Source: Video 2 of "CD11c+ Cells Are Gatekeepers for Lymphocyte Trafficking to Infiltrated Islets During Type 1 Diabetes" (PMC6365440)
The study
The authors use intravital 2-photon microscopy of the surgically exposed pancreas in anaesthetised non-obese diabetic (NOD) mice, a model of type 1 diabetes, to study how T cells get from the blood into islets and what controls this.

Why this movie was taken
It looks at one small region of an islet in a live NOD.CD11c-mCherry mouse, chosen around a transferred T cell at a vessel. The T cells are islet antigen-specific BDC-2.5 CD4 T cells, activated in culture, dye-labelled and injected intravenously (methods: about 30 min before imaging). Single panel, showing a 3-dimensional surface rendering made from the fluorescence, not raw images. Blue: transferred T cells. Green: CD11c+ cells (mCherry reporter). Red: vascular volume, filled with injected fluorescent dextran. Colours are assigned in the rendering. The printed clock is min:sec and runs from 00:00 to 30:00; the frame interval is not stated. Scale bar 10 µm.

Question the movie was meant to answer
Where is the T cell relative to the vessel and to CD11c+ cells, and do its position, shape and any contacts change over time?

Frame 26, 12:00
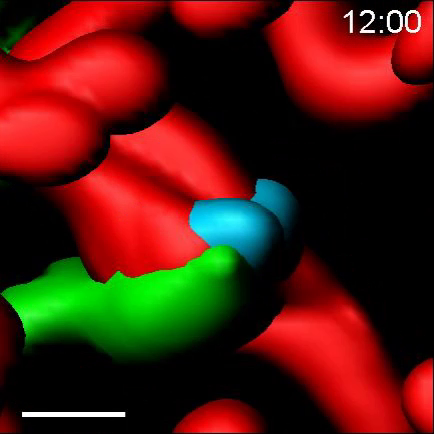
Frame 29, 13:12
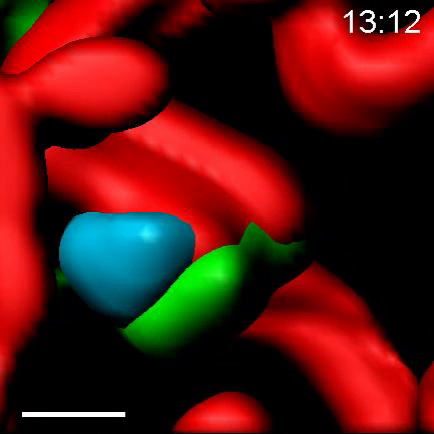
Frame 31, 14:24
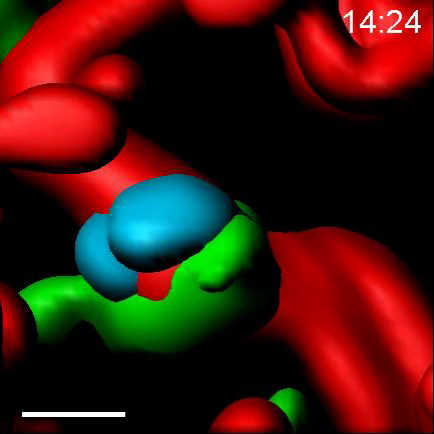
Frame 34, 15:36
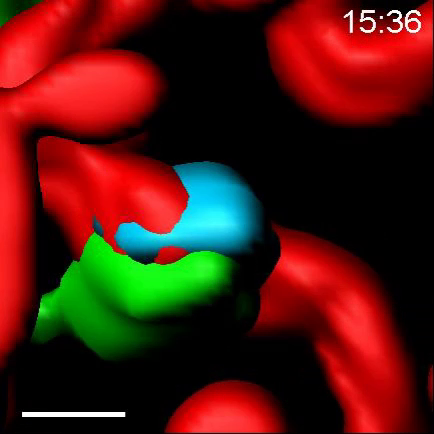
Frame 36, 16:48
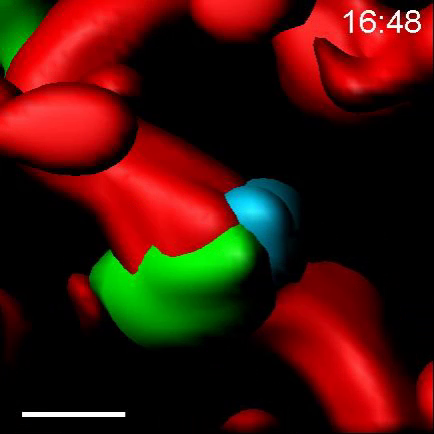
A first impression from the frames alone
The dextran-free gap persists when the T cell moves off it, and a CD11c+ process sits there. Seen: at 13:12 and 19:12 the visible T cell lies over the CD11c+ body, yet the plasma column still does not join the lower stretch. At 13:12 a pointed CD11c+ process lies at the gap, and at 24:00 a CD11c+ sliver does. At 25:12, after the T-cell sphere at 24:00, a broad outer dextran limb appears to run on into the lower stretch; by 27:36 a gap is back with the T cell beside it. Inference: the T cell may not be the only cause of the gap. The segment could be narrowed, blocked by an unlabelled cell, occupied or indented by the CD11c+ cell, or simply bend out of the rendered depth. Previous work reports islet phagocytes extending processes toward the lumen, so an intraluminal or constricting process is worth testing, but it is not shown here.

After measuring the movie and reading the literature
Vessel "gap" is probably mostly shading, not blockage
A dark break that seemed to interrupt a small vessel beside an immune cell is not a lasting block: the drawn vessel joins across it at 3 of 26 time points and in the paper's own cut-open view of another, and much of the break is probably the unlit side of nearer surfaces, although the rendering cannot exclude brief thinning of the vessel.

The first reader saw a dextran-filled column stop short of a lower stretch of vessel, with a CD11c+ process at the break even when the T cell had moved, and asked whether that process might enter or squeeze the lumen.

What could not be settled comes first. The movie shows a lit surface model, not fluorescence, so a black strip can be an unlit surface or empty space. Raw stacks would decide and are not available. I tried a substitute: a vessel edge cut off by a rounder body in front should look bitten into. For a vessel known to lie in front of another, this worked in 19 of 25 views. At the gap it was found in only 5 of 26; 7 were flat and 14 bulged outward. The gap is also often wider (22-62 pixels) than known shadow crescents (6-21 pixels). Both results speak against shadow alone at every time. The steep limb edge in 19 of 26 views fits shadow but would fit empty space too.

What is seen is this. The dark band is real in the picture and persists when the T cell lies elsewhere. But it is not constant: among 26 distinct time points the red surface joins across it at 3 (06:00, 21:36, 25:12), faintly and doubtfully at 4, and not at 19 (joins seen). A projected join could be overlap in depth, but the paper gives an independent view of one time: Figure 2B, cut open at 1:12, shows the vessel wall unbroken past and beneath the T cell while the movie shows the gap at 1:12. So at that time at least, the gap in the movie is not a break in the vessel. The feature is typically about 1.7 µm, against 1 µm pixels and 3 µm z steps, in a field that moves between volumes.

CD11c+ surface is the nearest object to the limb in 16 of 26 time points but in none of the last five, four of which still show a band. At 06:00 it sits at the tip while the vessel is joined. That does not support it as the cause; whether it touches blood is untested.

The best account is a mixture of shading and a thin, poorly sampled lumen bending behind the cells, about 75%. True displacement of dextran by the T cell is next. The nearest opened work, PMC5938291, already shows luminal processes of islet macrophages, and the authors invoke such processes. Nothing new is demonstrated. Video 1 cannot test it.

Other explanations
1. T cell really fills much of the lumen and displaces dextran, so the segment is truly thin or unfilled: about 15% as main cause. For: Fig. 2B shows the T cell occupying much of the cross-section; flat/convex limb ends allow a real end. Against: band stays with T cell moved left at 13:12, 19:12, 24:00; 2B continuous at 1:12.
2. CD11c+ process in or indenting the lumen: about 5%. For: green nearest the limb in 16 of 26; authors cite published luminal processes. Against: green nearest in 0 of the last 5 while a band is drawn in 4 of them; at 06:00 green is at the tip and the vessel joins; paper calls the cell perivascular. Luminal position untested.
3. Unlabelled leukocyte, platelet plug or pericyte: about 4%. No label, so untested; no positive evidence.
4. Two separate vessels: about 1%. Against: 3 joins of 26 and Fig. 2B.
Motion and coarse z sampling can contribute to any of these.

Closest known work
Nearest opened: PMC5938291 (passages read): CD11c+/CX3CR1-GFP islet macrophages anchored on vessels extend filopodia into the lumen and capture microparticles in isolated islets. Same cell class and vessel contact; it does not show dextran breaks or narrowing in the passages read. What would be new here is a CD11c+ process narrowing a capillary lumen, and this movie does not show that. PMC6365440 (source, passages read): same cell; Fig. 2B continuous vessel; luminal processes already invoked. PMC3009738 (passages read): intravital pancreas, CD11c-eYFP cells keep close contact with microvessels and extend/retract processes; no lumen gap in those passages. Seen as search openings only, not opened: PMC8962364, PMC8833245 (brain capillary stalling/obstruction), PMC9259887 (islet pericytes and flow).

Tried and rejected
My first claim, that the band is mostly pure shadow with occlusion edges (85%), was narrowed: the edge-shape test, which finds occlusion in 19 of 25 control views, found it in only 5 of 26 gap views (looser version 4 of 26). Steepness (19 of 26) was demoted because empty space would give it too. Whole-frame red-to-red distance rejected: seed picked fragments. Flank-width statistic rejected: missing values. Threshold 4-6 joins treated as weak. Visual impressions of edges "cut to the near object's outline" are not used as general evidence.

